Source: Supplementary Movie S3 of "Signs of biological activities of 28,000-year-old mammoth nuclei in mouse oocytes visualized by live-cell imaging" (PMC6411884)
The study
The authors pick nucleus-like structures from muscle of a 28,000-year-old woolly mammoth ("Yuka") found in Siberian permafrost, inject them into living mouse metaphase II oocytes (nuclear transfer) and film them. Frozen elephant tissue nuclei serve as a control elsewhere.

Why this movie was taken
It covers the period soon after injection, before chemical activation of the oocyte. The B6D2F1 mouse oocyte was given mRNA for histone H2B-mCherry (chromatin, red) and EGFP-EB1 (microtubules/spindle, green). The oocyte's own metaphase II chromosomes were not removed, for comparison; the authors recognise them by their typical shape and by both probes being on them when imaging starts. Panels: H2B top left, EB1 top right, DIC (transmitted light) bottom left, H2B/EB1 merge bottom right. Spinning disk confocal, 51 planes 2 µm apart, every 4–5 min. Printed clock is h:min from the start of imaging, 00:00 to 02:56. No scale bar is visible.

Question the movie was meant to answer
How, if at all, do the chromatin and spindle probes behave at the injected nucleus over time, compared with the oocyte's own chromosomes?

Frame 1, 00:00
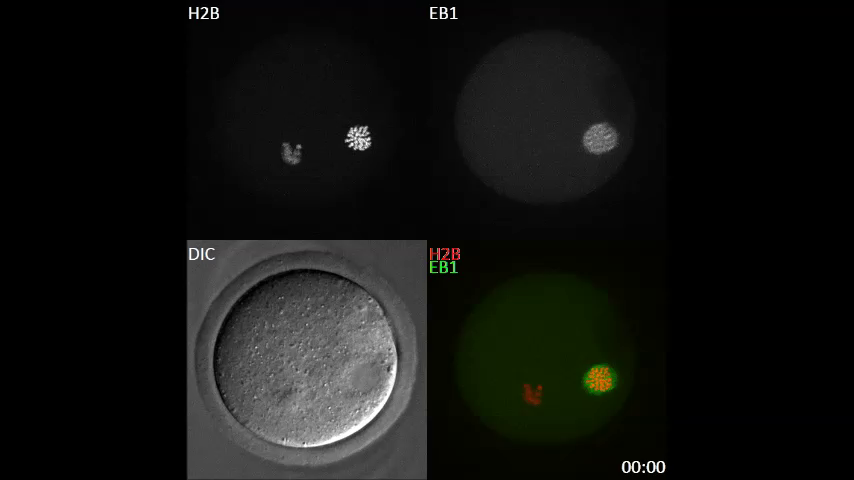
A mouse oocyte arrested at metaphase II is holding its own chromosomes on a spindle while its cytoplasm meets a 28,000-year-old nucleus. In such eggs, high CDK1-cyclin B activity, protected by Emi2's block on the APC/C, keeps the chromosomes condensed and aligned until fertilisation or activation. The spindle forms without centrioles, through microtubule-organising centres and Ran-GTP signalling around chromatin. EB1 rides growing microtubule ends, so its accumulation reports active polymerisation. From other work, fresh somatic nuclei placed in this cytoplasm usually lose their envelope and condense prematurely (PMC7177533), and gather a spindle; the experiment asks whether mammoth material can still prompt any of this.

The oocyte's own chromosomes form a compact rosette near the cortex within an EB1-rich disc, as expected of a metaphase plate and spindle seen roughly pole-on; in DIC the spindle excludes granules, leaving a smooth patch. Deeper in the cytoplasm, the second H2B-positive body, presumably the mammoth nucleus, is a dimmer, horseshoe-shaped clump without resolved chromosomes. A compact dot about 2–3 µm across, clearly brighter than the rest, sits on the tip of its shorter arm; it could be a denser piece of the same chromatin or a separate body, even a stray mouse chromosome. The clump probably already carries mouse H2B-mCherry, by incorporation or looser binding to exposed DNA, although autofluorescence cannot be excluded from this frame. EB1 is not enriched there, so no spindle is detectable around it yet.

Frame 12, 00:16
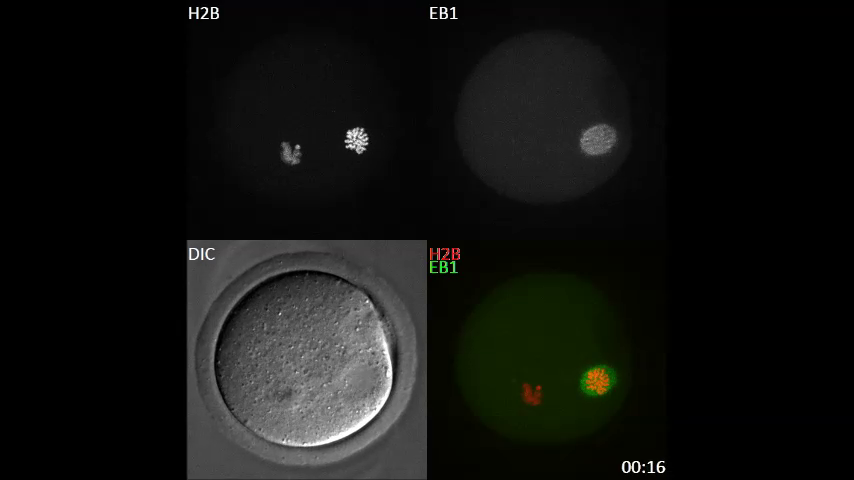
The mammoth chromatin is accumulating H2B signal while the oocyte holds metaphase arrest. Over 16 minutes the clump's signal rises by roughly a quarter while the oocyte's chromosomes stay level, which favours mouse H2B-mCherry loading onto the old chromatin over fixed autofluorescence or an overall brightening. The clump keeps its horseshoe shape and the brighter dot on its shorter arm. EB1 does not gather around it, but a faint EB1 speck appears at 00:12 a few micrometres off its other arm and is barely visible now; one such speck could be a cytoplasmic organising centre or noise.

The cortex on the spindle side changes shape. From about 00:04 the rounded surface beside and just above the spindle flattens and draws back from the zona, widening the perivitelline gap. In mouse eggs, chromosomes near the cortex organise an actin cap and an actomyosin ring (PMC3179692), so local tension is a likely cause. A slow recovery of shape or volume after injection could look the same, and no actin probe is present to decide.

The spindle moves slightly inward with this surface, and its EB1 outline becomes a little more oval as the chromosome rosette narrows, probably because the spindle is tilting. The chromosomes stay together, so there is no sign of anaphase.

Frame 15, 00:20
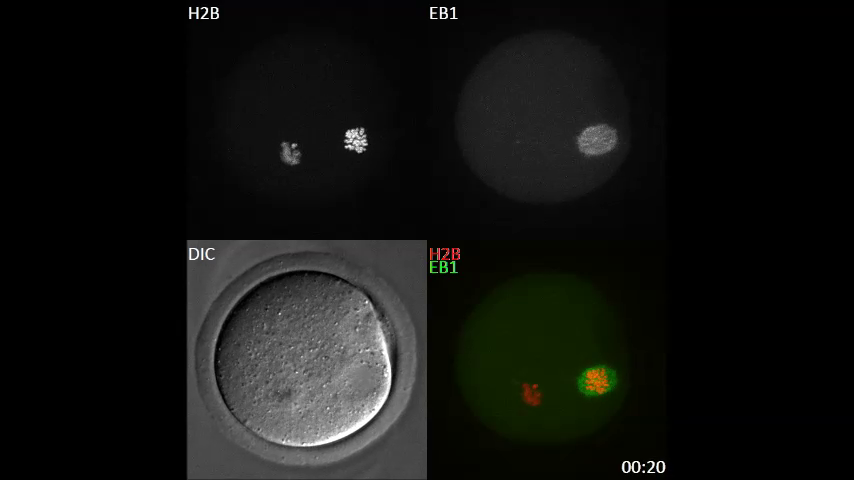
The bright dot on the mammoth chromatin is coming loose: it shifts about 2 µm off the tip of the shorter arm into the mouth of the horseshoe. The arm it sat on stays where it was, so this is one small body moving rather than the clump folding or condensing. Its motion is toward the longer arm, which something pulling from that side would produce, but a passive turn of a loosely attached piece would look much the same over one interval. No separate chromosomes appear in the clump.

Beyond the longer arm, on the side away from the spindle, the faint EB1 speck is clearer than at 00:16 and has moved about 2 µm closer to the chromatin. Having now appeared in three successive images since 00:12, it is unlikely to be noise. It is probably a small cytoplasmic microtubule-organising centre, because it lies several micrometres away from the dot and off the DNA.

The oocyte's own spindle lengthens in outline, with EB1 streaks along its long axis, while its chromosomes shift from a radial rosette to a blockier group. This supports the continued tilting suggested earlier, still without chromosome separation.

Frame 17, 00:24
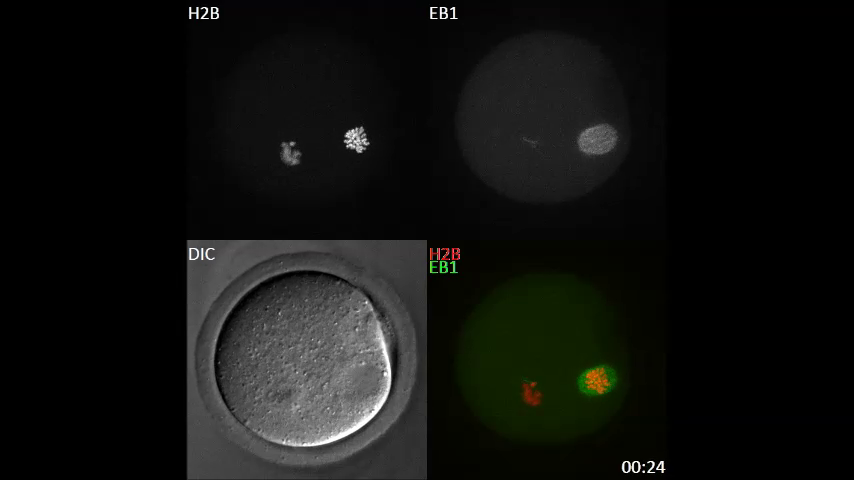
Microtubules now appear to connect the bright dot with the cytoplasm beyond the mammoth clump. The faint EB1 speck of 00:20 gives way to a thin, slightly bent line, roughly 8 µm long, that starts near the speck's position and ends on the dot, where EB1 is strongest. This makes a local response more likely, although one frame does not establish it. A few microtubules growing from a cytoplasmic organising centre and catching the dot would look like this. So would growth from the dot itself through RCC1 and Ran-GTP, if its chromatin binds mouse factors. If the panels are depth projections, contact with the DNA is not certain. The line is far weaker than the oocyte's spindle and has no poles.

The dot has moved about another 1 µm across the mouth of the horseshoe, along this line and toward the longer arm. The clump's two arms stay in place, with no resolved chromosomes and no EB1 along them.

The oocyte's chromosomes look radial again within an unchanged oval spindle, so the blocky arrangement at 00:20 was probably a passing rearrangement, weakening the case for continued tilting. Metaphase arrest holds.

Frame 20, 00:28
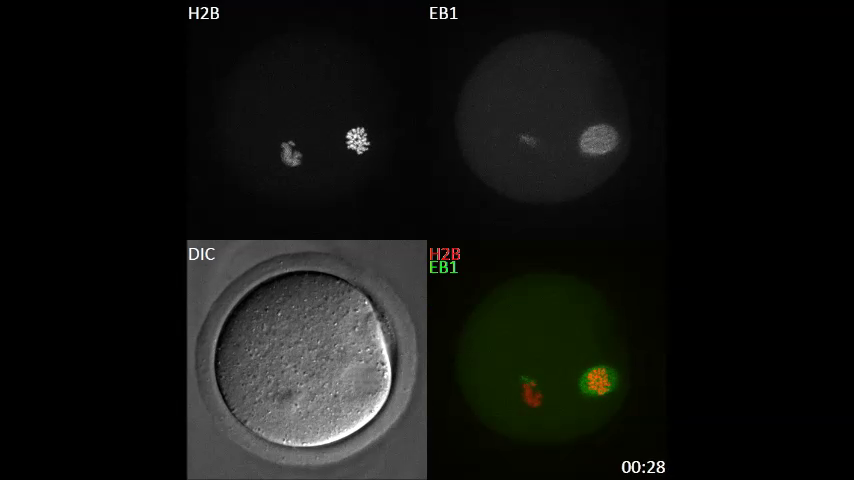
The microtubules beside the mammoth clump have multiplied into a small, dense array. The thin EB1 line of 00:24 is now a thick, spindle-shaped patch about 10 µm long with a faint lengthwise grain, carrying over three times as much EB1. It caps the tip of the clump's longer arm, where the bright dot now lies. Growth over successive frames makes a passing microtubule unlikely. Branching off existing microtubules through augmin and TPX2, with motors bundling them, could thicken a line this quickly. Whether the dot's chromatin supplies a Ran-GTP signal or a captured organising centre does the work remains open. The array sits around the dot at one end of the clump and leaves the bulk of the DNA bare, so it is at most an early spindle.

The dot has crossed the mouth of the horseshoe and sits against the longer arm's tip at the array's inner edge. Its steady travel toward the array suggests microtubules pulling on it; the two arms of the clump have not closed or condensed, and no chromosomes resolve.

The oocyte's own chromosomes form a clear radial ring within an unchanged spindle, so metaphase arrest holds.

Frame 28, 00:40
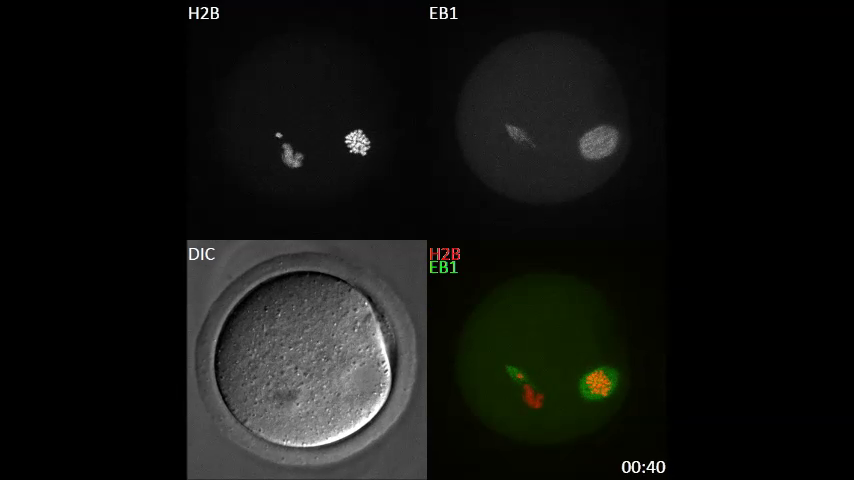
The bright dot is leaving the mammoth clump, and a spindle-like structure is assembling around it. Between 00:28 and 00:36 it slides off the tip of the longer arm into the EB1 array; a gap from the main mass shows by 00:36 and is wider by 00:40, at about half a micrometre per minute. The array lengthens from about 10 to 16 µm, nearly triples its EB1, and takes a tapered spindle shape enclosing this fragment, with a thin tail reaching back past the clump's end.

Steady movement along the array suggests capture and transport by microtubules or motors, though kinetochore attachment is not shown. It may not be needed: beads coated with plasmid DNA induce bipolar spindles in mouse eggs without kinetochores (PMC2664963). The fragment may provide most of the local Ran-GTP signal, while the larger clump stays put without EB1 around its bulk, although its H2B signal keeps rising. A stray oocyte chromosome remains a serious alternative for the fragment, because its total H2B signal is close to one-twentieth of the oocyte's set of 20 chromosomes; projection makes that comparison rough.

The oocyte's spindle turns slightly, but its chromosomes stay grouped, so metaphase arrest holds.

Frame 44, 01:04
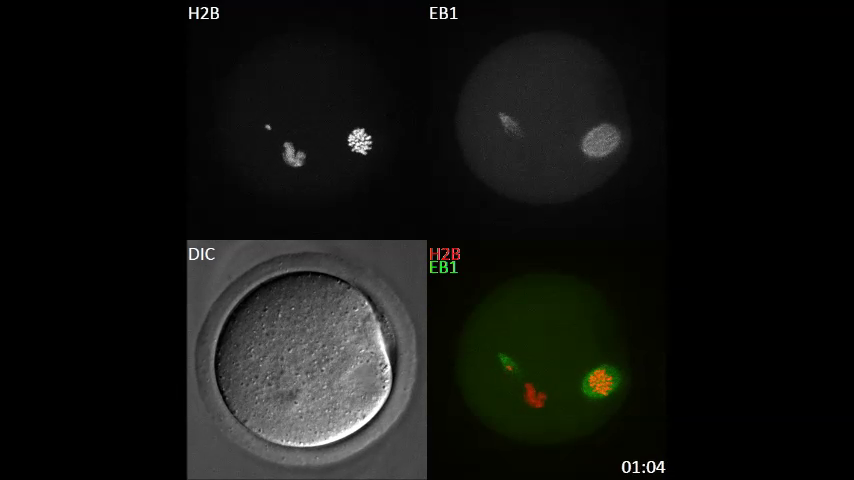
The small spindle and its captured fragment are now travelling together as one unit, away from the mammoth clump. The gap widens gradually between 00:40 and 01:04, while the fragment stays within the tapered EB1 array but drifts toward its clump-facing side. The array's tail shortens and no longer reaches the clump. Assuming a typical mouse egg diameter, the unit moves about 6 µm, or roughly a quarter of a micrometre per minute, half the speed at which the fragment first left and far slower than a motor carrying cargo freely. The clump barely moves, so bulk streaming is unlikely. Actin-based forces or pushing by the array's own microtubules are possible, but neither is labelled.

The fragment's capture has lasted, yet the array does not grow, possibly because so little chromatin supports it. The larger clump gains nearly a fifth more H2B signal while the oocyte's chromosomes hardly change, so it is probably still loading mouse histone. It keeps its lobed form and gathers no EB1: taking up histone has not been enough to build a spindle. This strengthens the view that the fragment, whether mammoth or stray mouse chromatin, sustains the array.

The oocyte's chromosomes remain grouped in their spindle, so metaphase arrest holds.

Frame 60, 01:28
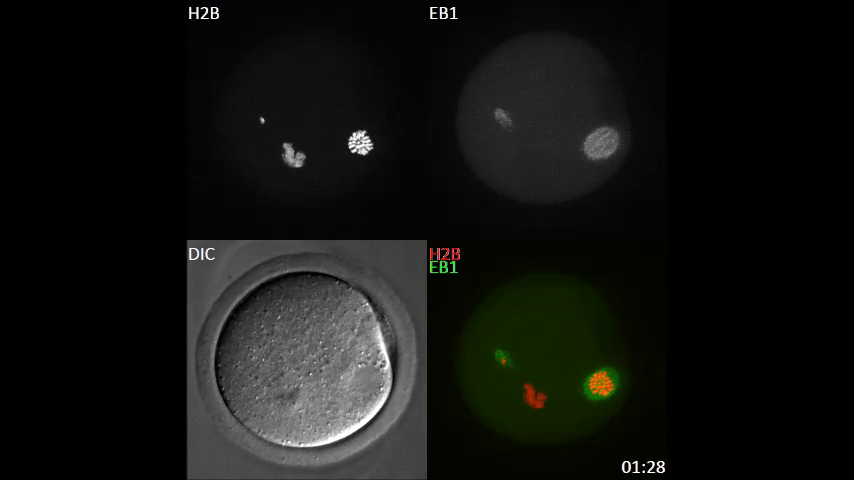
The small spindle is still carrying its chromatin fragment away from the mammoth clump, at a little under 0.2 µm per minute if the egg is of typical size. That is somewhat slower than before, and the clump stays in place. The array moves along its own long axis and becomes shorter and blunter. The fragment sits toward its clump-facing end, with more EB1 ahead of it than behind. A balanced bipolar spindle would hold chromosomes near its middle, so this array is probably lopsided, perhaps with one dominant microtubule-organising end. Growth at microtubule tips evidently continues, but with no net gain in size.

The fragment remains compact, which suits condensed chromatin but does not settle whether it is mammoth or mouse. The clump has brightened by about another eighth and its brightest parts now nearly match the fragment, so brightness no longer sets the two apart. The clump shows no new condensation and gathers no EB1, even after almost 90 minutes of imaging.

The oocyte's spindle looks rounder at the end, perhaps from a slight tilt toward pole-on, while its chromosomes remain grouped and metaphase arrest holds.

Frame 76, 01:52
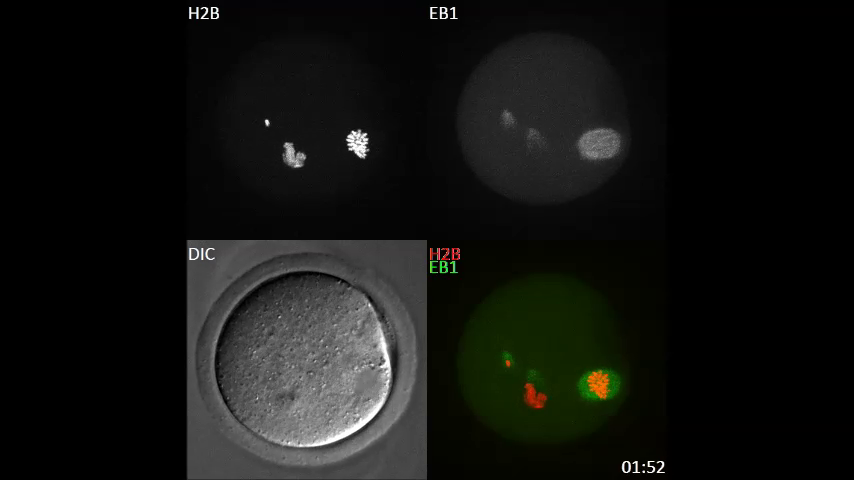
A second microtubule array is growing beside the larger mammoth clump, so the fragment is no longer the only site with microtubules on this side of the egg. A faint EB1 speck appears at 01:32 in the cytoplasm between the clump and the oocyte's spindle, about 5 µm off the clump. It grows while shifting toward the clump, and from about 01:44 it arches over the clump's open side, ending as a fan splayed toward the DNA. Because it starts off the chromatin, a cytoplasmic organising centre drawn in and amplified near it fits better than nucleation on the DNA surface. Ran-GTP from the clump could help, but actual contact is unproven. The clump goes on gaining H2B signal without visibly condensing or reshaping.

The fragment's outward travel stalls from 01:28, then reverses in the last 10 minutes or so, bringing it about 2 µm nearer the clump. Its own array loses roughly a third of its EB1 over the same period, while the new one gains about as much as the first still has. The two may be competing or interacting, though no link is visible.

The oocyte's spindle becomes barrel-shaped as its chromosomes narrow into a plate across it, so it is probably rotating toward side-on, still in metaphase.

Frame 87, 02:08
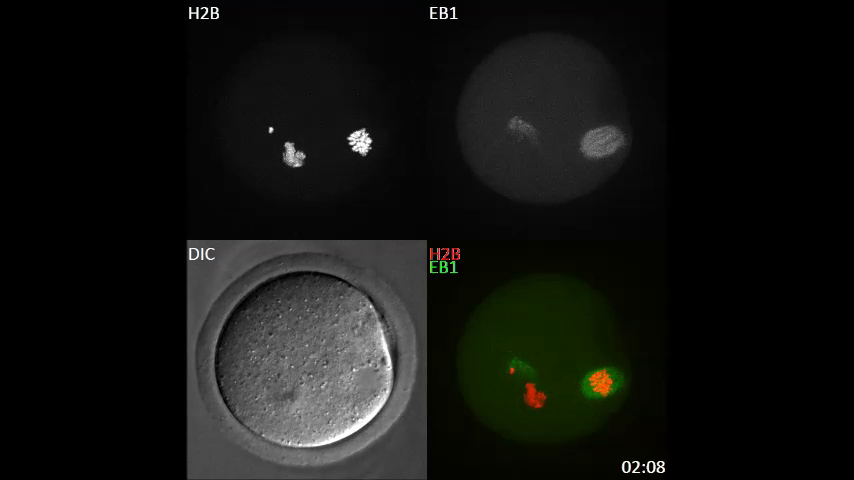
The two microtubule arrays on the mammoth side are joining into one. The array over the clump first shifts away from it toward the fragment, while the fragment moves back perhaps 3–4 µm, and by 02:04–02:08 the gap in EB1 has closed into one bent, faint band. Crosslinking motors such as dynein, HSET or kinesin-5 could draw two arrays together once their microtubules overlap. If the panels are depth projections, simple overlap remains possible, but the mutual approach supports the earlier suspicion that they were interacting.

The fragment stays compact at the outer end of the band rather than near its middle, so this is not an organised bipolar spindle. The clump does not move, condense or resolve into chromosomes, and only a thin tail of EB1 still trails beside it. Its own microtubules were therefore only loosely held, if attached at all.

The oocyte's spindle turns slightly, but its chromosomes spread back into a rounder group, weakening the idea that it was rotating side-on. Metaphase arrest holds.

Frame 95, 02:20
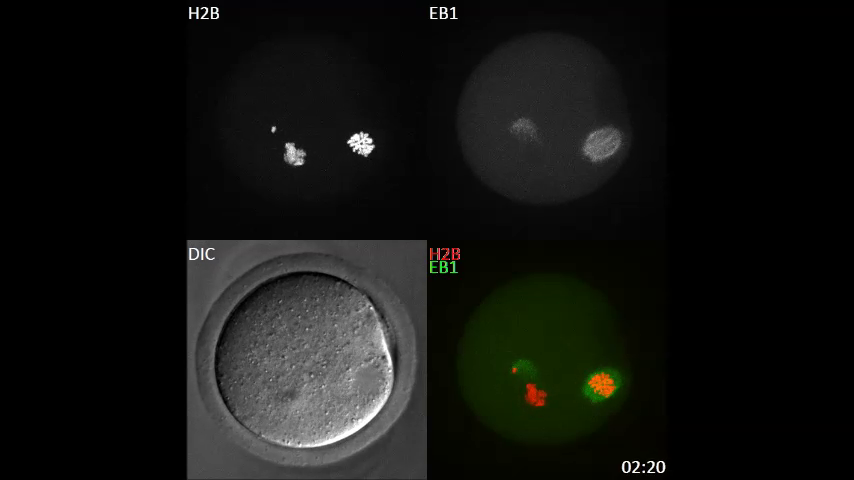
The joined microtubules on the mammoth side are now contracting into a single compact array, which supports the earlier reading that two arrays were merging. The bent EB1 band of 02:08 shortens from about 17 to 14 µm and broadens into a dome beside the clump, splayed on its clump-facing side, while the thin tail grows fainter without vanishing. Total EB1 does not fall, so the shortening is gathering rather than loss of microtubules. Motors that gather microtubule ends, such as dynein or HSET, would probably pull a loose band together this way.

The fragment moves only about 1 µm further inward and stays at the array's outer edge. It is apparently still associated with the microtubules but not held at the centre of a balanced spindle. The larger clump keeps its position and lobed outline, though the cleft between its lobes is narrowing slightly. It is no longer dim, carrying about two and a half times its starting H2B signal. The nearby microtubules are not organising it into chromosomes.

The oocyte's spindle turns by a modest angle, and its chromosomes form a radial rosette with clearer gaps. They remain together, so metaphase arrest holds.

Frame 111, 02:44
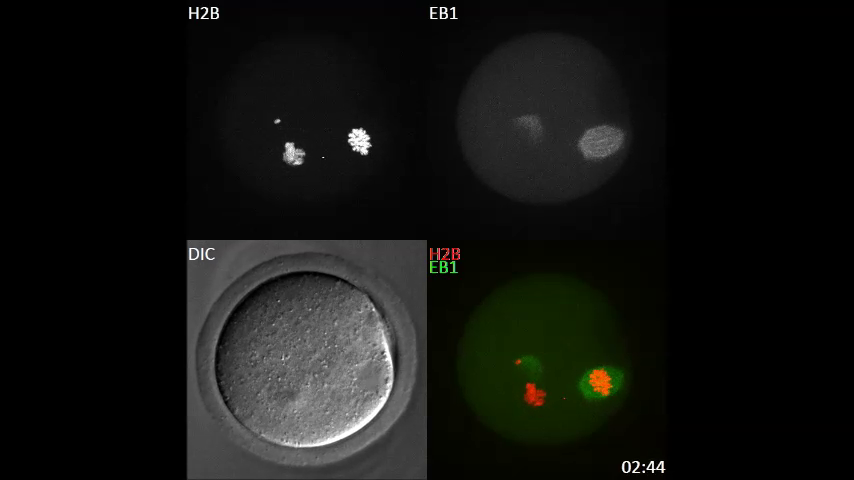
The mammoth clump changes shape abruptly between 02:20 and 02:24: its arms close together, its outline becomes rounder and it shifts by about 1 µm. Its projected area falls by roughly a tenth and then largely recovers, so this is better read as the clump folding or turning than as condensation. At the same moment a thin EB1 tail reaches back along the clump's spindle-facing side; it shortens by 02:28 and is gone by 02:32. Microtubules pushing or pulling on the clump could have moved it, but a chance turn cannot be excluded. No chromosomes resolve and no lasting EB1 gathers on the clump.

The merged array holds together without maturing into a spindle. The dome draws out into a fainter, curved band, and the fragment swings with its outer tip, perhaps 4 µm in all, ending slightly farther from the clump. This supports a lasting attachment at one end, and shows that the inward pull has ended without centring the fragment between two poles. A bright H2B dot between the clump and the oocyte's spindle at 02:44 appears in only one frame, so is probably detector noise.

The oocyte's spindle becomes longer with more tapered ends as its chromosomes narrow across it, probably by turning toward side-on. A similar change at 01:52 reversed, and metaphase arrest holds.

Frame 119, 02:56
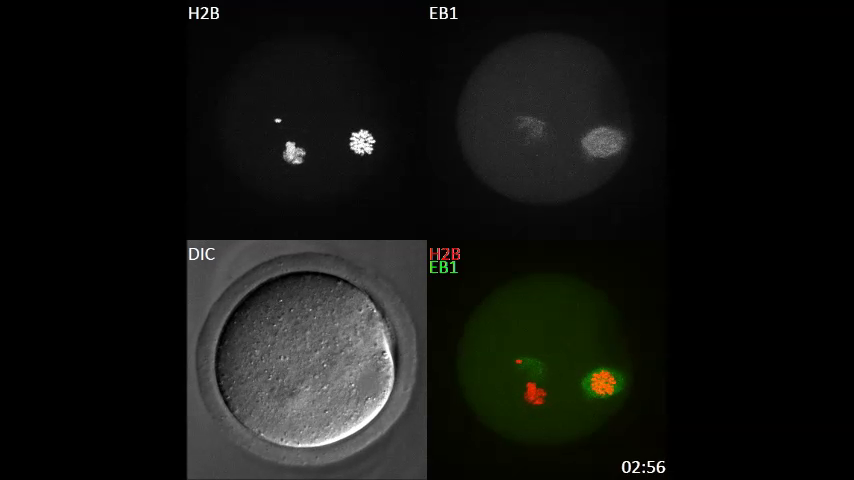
The microtubule array on the mammoth side is loosening rather than developing into a spindle. Its EB1 band stays in place but by 02:52 breaks into fainter, separated strands, and at 02:56 it is an open arch trailing toward the clump. Its total EB1 is not clearly lower, so growing tips have spread out more than they have been lost; probably too little crosslinking keeps the array compact, though part of it moving out of focus could add to the patchiness. The fragment holds its place at the outer tip, so its one-sided association outlasts the loss of order.

The clump keeps the closed, lobed form it took at 02:24. After almost three hours in metaphase cytoplasm it carries more than two and a half times its starting H2B signal, a much larger proportional gain than the oocyte's chromosomes show, but it has no resolved chromosomes and no spindle of its own.

The oocyte's chromosomes reopen into a radial rosette and their spindle shortens in outline, so the turn toward side-on suggested at 02:44 has reversed again, consistent with a rocking spindle. The chromosomes never separate during the movie, so the weak response near the mammoth material cannot be blamed on the egg leaving metaphase arrest.

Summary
A metaphase II egg keeps CDK1 activity high and builds microtubules without centrioles, using organising centres and Ran-GTP signals from chromatin. The oocyte's own chromosomes stayed grouped in an EB1-rich, rocking spindle from 00:00 to 02:56. The cortex beside them flattened and drew back from about 00:04, then partly recovered late in the movie.

The mammoth clump carried H2B signal from the start, with a brighter dot on one arm and no EB1. A faint EB1 speck appeared nearby at 00:12; by 00:24 an EB1 line reached the dot. The dot crossed the clump's open end and by 00:36 had left it, inside a small, tapered, spindle-like array. The two travelled outward until about 01:28, then stalled. A second array arose near the clump from 01:32, and the arrays appeared to merge by 02:08. The band compacted around 02:20, then loosened into an open arch by 02:56, with the fragment at its outer tip.

The clump's H2B signal rose steadily. Its shape held until its arms closed together, mostly between 02:20 and 02:24. Individual chromosomes never resolved.

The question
The movie answers this partly. H2B labels the injected material from 00:00 and rises more than two and a half times by 02:56, against about 1.4 times for the oocyte's chromosomes (a slight underestimate, as their brightest parts saturate). That favours mouse histone joining the old chromatin. EB1 responds later and locally, around the fragment rather than the clump. The oocyte's chromosomes instead keep a stable, full-sized spindle throughout.

Mammoth material may therefore prompt spindle-like assembly, but the movie shows no stable bipolar spindle, chromosome alignment or segregation. In the companion movie of other eggs, injected elephant and mammoth material also brightens with H2B. A one-sided EB1 array forms beside the elephant nucleus after about an hour, one mammoth egg gathers EB1 at one H2B body, and another gathers none on its clump in three hours. The response is thus variable. The fragment's origin, direct microtubule contact and true histone incorporation remain unproven.

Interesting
The small fragment held microtubules better than the much larger clump. Its total H2B is close to that of one oocyte chromosome and it brightens little, unlike the clump, so a stray mouse chromosome is a serious possibility; better-preserved mammoth chromatin is the other. I am confident of the association, not of the identity. Species-specific DNA FISH, kinetochore staining and counting the oocyte's 20 chromosomes would test it.

Both arrays began as EB1 specks off the DNA that then approached it. Captured cytoplasmic organising centres and crosslinking motors could explain this; free EB1 foci also appear away from chromatin in a companion mammoth egg. Confidence is moderate, because depth overlap is possible. Pericentrin imaging with 3D tracking, plus HSET, dynein or kinesin-5 inhibition, would test it.

The clump brightened without clear condensation: its projected area did not shrink overall, and the late closure may be folding or turning. Histone loading onto degraded chromatin and a growing H2B-mCherry pool could both contribute. I am fairly sure of the change, not its cause. Photobleaching recovery, controls without injected mRNA for autofluorescence, and condensin depletion would separate these.

